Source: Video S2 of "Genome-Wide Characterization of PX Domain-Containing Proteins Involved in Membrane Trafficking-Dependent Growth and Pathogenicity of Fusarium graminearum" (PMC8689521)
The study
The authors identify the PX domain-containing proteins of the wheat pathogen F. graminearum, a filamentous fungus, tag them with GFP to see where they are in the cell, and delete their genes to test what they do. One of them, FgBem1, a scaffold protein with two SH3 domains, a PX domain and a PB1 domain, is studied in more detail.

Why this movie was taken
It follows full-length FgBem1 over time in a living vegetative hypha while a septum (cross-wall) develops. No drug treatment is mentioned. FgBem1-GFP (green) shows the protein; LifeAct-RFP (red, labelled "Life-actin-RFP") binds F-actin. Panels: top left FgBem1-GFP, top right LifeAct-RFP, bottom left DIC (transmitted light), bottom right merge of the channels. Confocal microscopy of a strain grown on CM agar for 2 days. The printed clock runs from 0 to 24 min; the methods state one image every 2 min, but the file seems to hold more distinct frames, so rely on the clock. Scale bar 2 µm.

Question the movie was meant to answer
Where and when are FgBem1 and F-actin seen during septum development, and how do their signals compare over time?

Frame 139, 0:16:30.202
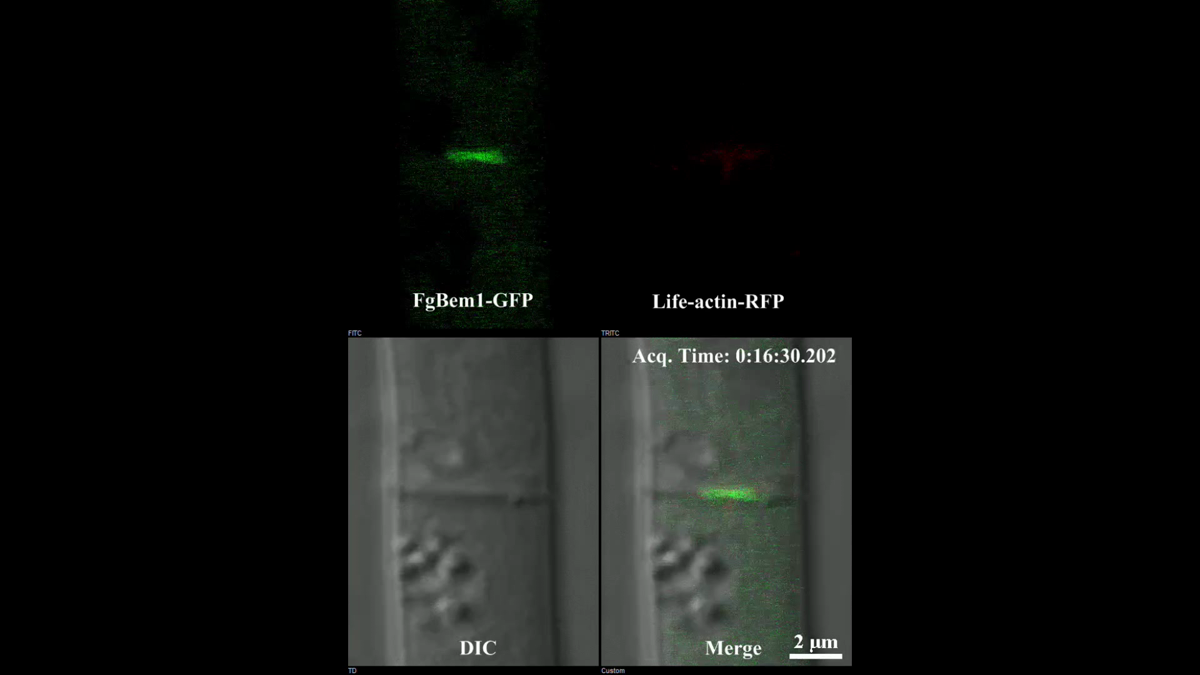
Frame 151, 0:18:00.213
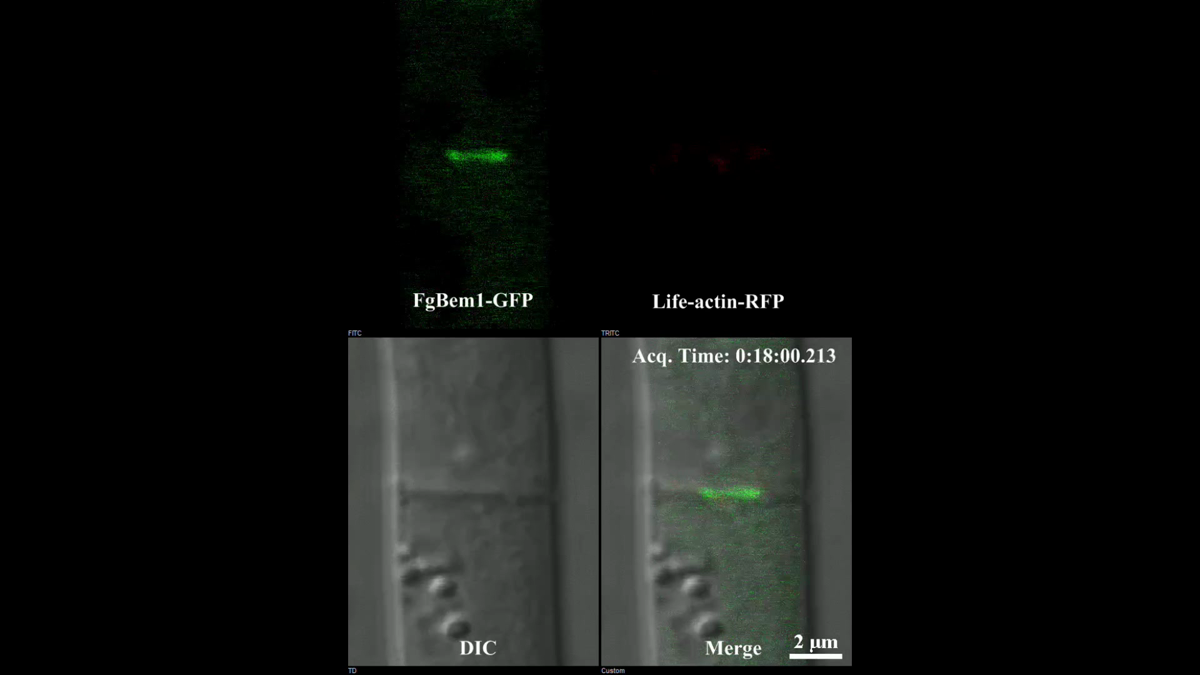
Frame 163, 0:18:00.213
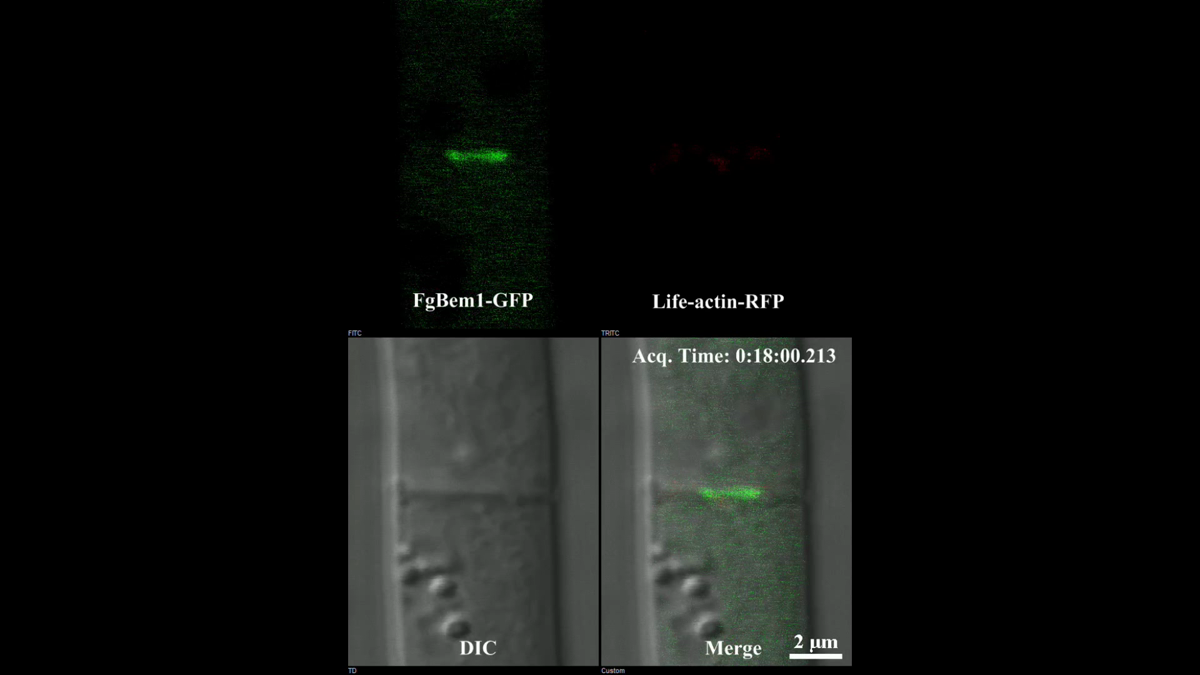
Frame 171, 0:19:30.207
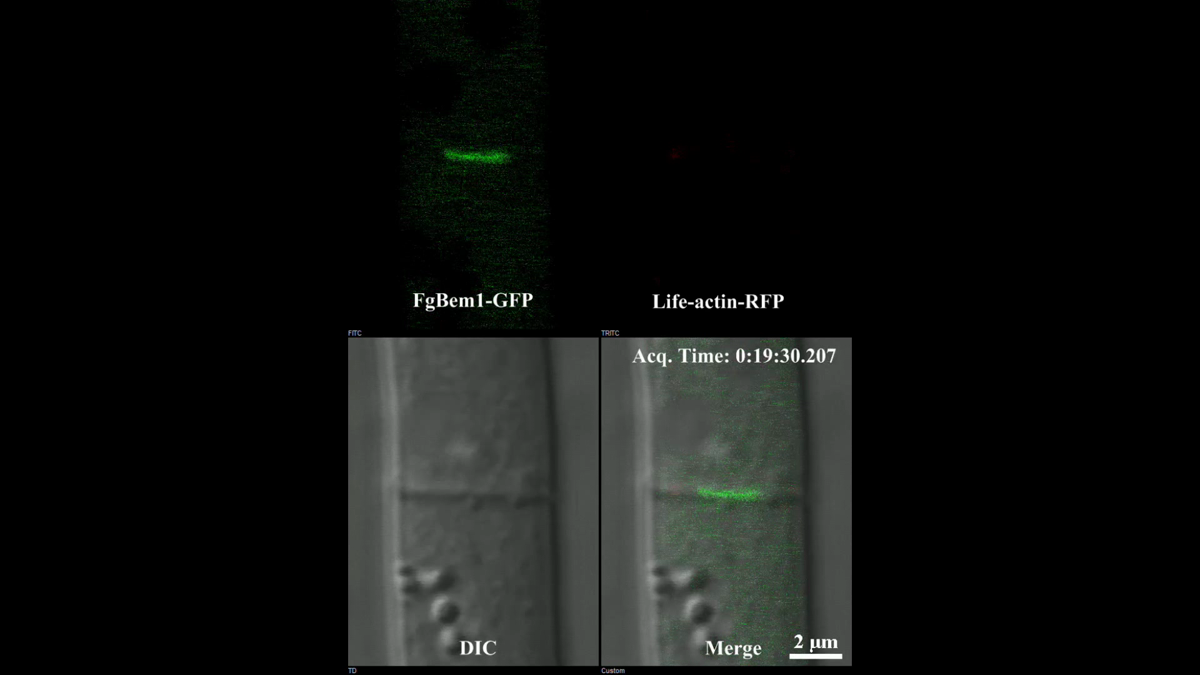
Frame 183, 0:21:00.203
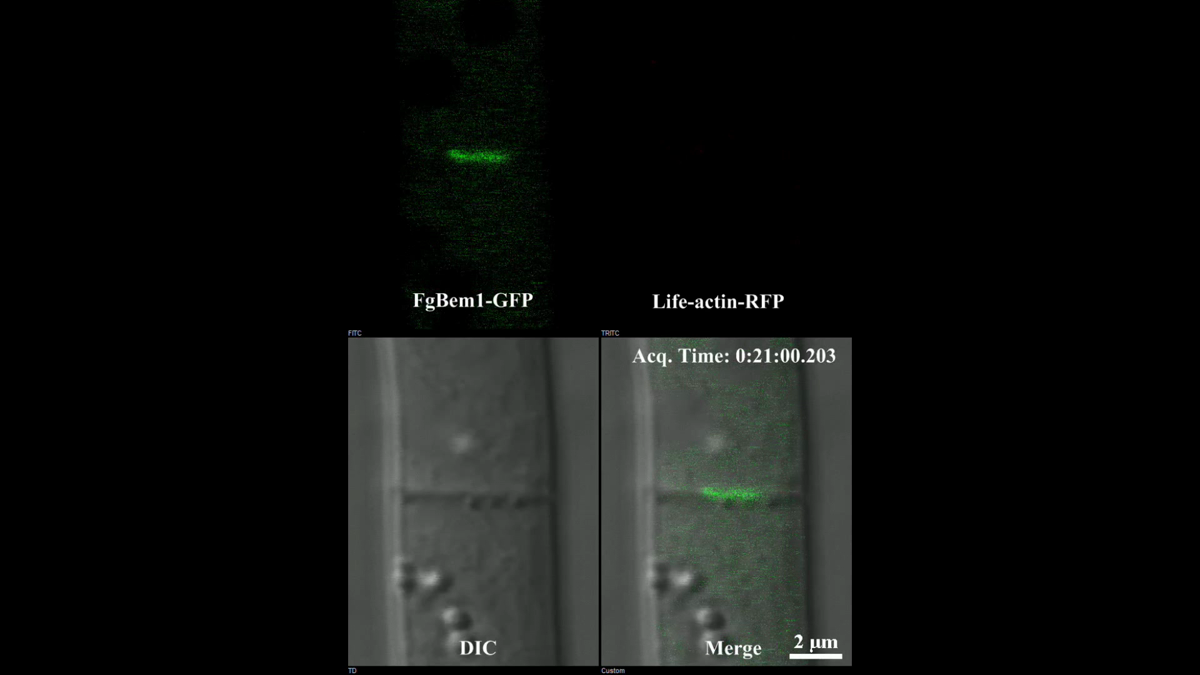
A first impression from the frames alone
The centre of the septal domain may empty in order: F-actin first, FgBem1 later, leaving a collar wider than the final closing ring. In the frames, LifeAct at 13.5 min is a single central patch. At 15 min it is a two-lobed band, brighter toward its ends and about as long as the FgBem1 line. FgBem1 is even then, but at 18, 22.5 and 24 min its own ends are brighter than its middle, with peaks about 1.5-1.6 µm apart. Earlier, the FgBem1 peaks had closed to about 1.1 µm (10.5 min) and merged (12 min). The late spacing is therefore not just a ring stopped in place: either the middle cleared or the domain reorganised outward. The inference is that the young septum forms a central zone, perhaps around a pore or plug, which excludes actin and then FgBem1. The pattern is not constant, since the line is more even at 19.5 and 21 min, so noise and focus remain serious alternatives.

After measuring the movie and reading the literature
Bem1 band at new septum sometimes centre-dim
In the one cross-wall filmed, the scaffold protein FgBem1 stays as an even bar for about five minutes after the ring closes and is then dimmer in its middle in 3 of 5 later images, which fits the ring around the central pore already shown in the paper, while the idea that actin and then FgBem1 are excluded from the centre in order is not supported.

What cannot be tested comes first. There is one septum, one focal plane and no pore marker, and no other movie shows full-length FgBem1 at a septum. Whether the middle truly empties, or a fixed ring drifts through focus, stays open.

A fungal cross-wall grows inward behind a closing actin ring and normally leaves a small central pore. The first reader proposed that the middle of this zone then empties in order, actin first and FgBem1 later, leaving a collar wider than the closing ring.

What is seen. The movie holds 17 real images, 1.5 min apart. FgBem1 is two-lobed while the ring closes, then even in 4 of 4 images from 12 to 16.5 min, then centre-dim in 3 of 5 from 18 to 24 min. The dips at 22.5 and 24 min lie at the band's middle, exceed noise by two ways of measuring and appear in both halves of the band. The one at 18 min is less secure: off-centre by 0.4 µm and not firm in a fixed window. At 19.5 and 21 min the bar is even overall. LifeAct is two-lobed in the single image at 15 min.

What does not hold. The collar is not clearly wider: peak spacing grows from 1.1 to 1.5 µm, but the left edge is fixed from 10.5 min and the right edge nearly so from 12 min. A dip opening in a fixed band moves its maxima outward. Actin is not kept out of the centre either: it is brightest there again at 16.5 min, and a patch covers the FgBem1 dip at 22.5 min. The proposed cause, exclusion by a pore or plug, was not tested by anything here.

Is it known? The source's 3D view shows an annulus with a dark middle (1 of 1), and Fig. S3 shows broken bars in 4 of 4 DMSO and nocodazole septa. Against this, the Fig. 1E section shows no clear gap in 2 septa, and LatA septa are only notched. The authors describe a disk-like structure around the pore that outlasts actin, and cite a Neurospora Bem1 ring. In Neurospora, formin leaves while BUD-4 stays on the inner half, and BUD-6 keeps a pore ring.

What is left as new is one timing detail in one septum: an even band first, a centre-dim one within about 10 minutes. PX-deleted FgBem1 shows no late dip in 0 of 2 septa before it fades, which neither supports nor refutes it. Face-on stacks of many septa would decide.

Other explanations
(a) Fixed annulus, changing focus or sampling. For: the dip appears at 18, is absent at 19.5 and 21, returns at 22.5; cell contents move. Against: 0 of 4 dips at 12-16.5 min; DIC gradient (1.04, 1.02, 0.96, 1.24, 0.93 over 18-24 min) does not track the dip, though it is a weak focus proxy. About 0.4.
(b) Real loss from the middle after closure. For: middle down about 39%, ends level. Against: one plane, not monotonic, total also falls. About 0.38.
(c) Speckle or patchiness. For: off-centre 18 min minimum, split halves disagree at 19.5 and 21. Against: bootstrap and split halves at 22.5 and 24. About 0.1 for those two, 0.3 for 18 min.
(d) Outward move to a wider collar. For: peak spacing 1.1 to 1.5 µm, right edge +0.2 µm at the end. Against: left edge fixed, right edge almost in place by 12 min. About 0.07.
(e) Ordered exclusion of actin then FgBem1 by a pore or plug. For: 1 image (15 min) of two-lobed actin before the FgBem1 dip. Against: actin central at 16.5 and 22.5 min. About 0.05.
(f) Bleaching. Background steady at about 14-16; would not be centre-specific. Below 0.05.

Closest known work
Nearest: PMC8689521 (opened; source): same protein, annulus around the pore, outlasts actin. Left as new: only when the middle of the band dims after closure, in 1 septum.
PMC4011870 (opened, passages): Neurospora formin ends on the inner third of the septum and disappears, actin-binding proteins leave at completion, BUD-4 covers the inner half and stays, cables leave finished septa; same order of leaving and staying, different proteins.
PMC3265482 (opened, passages): BUD-6 closes with the septum, ends as a ring round the pore and persists over four hours; different protein.
PMC3210136 (opened, passages): CDC-42 and RAC at forming septa; no annulus timing in the passages read.
The Neurospora Bem1 ring paper (source ref. 38) was not found in open PMC and not read; it could already contain the timing.

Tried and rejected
Outward reorganisation (edges nearly fixed). Actin exclusion (registered overlay and lobe values). Bleaching. Noise as sole cause at 22.5 and 24 min. Replication in S3, including its dim late slices: 0 of 2 septa, wrong protein form. DIC gradient as focus explanation: no relation, weak proxy. Two septum faces as source of the dip: not resolved, thickness 8-11 px.

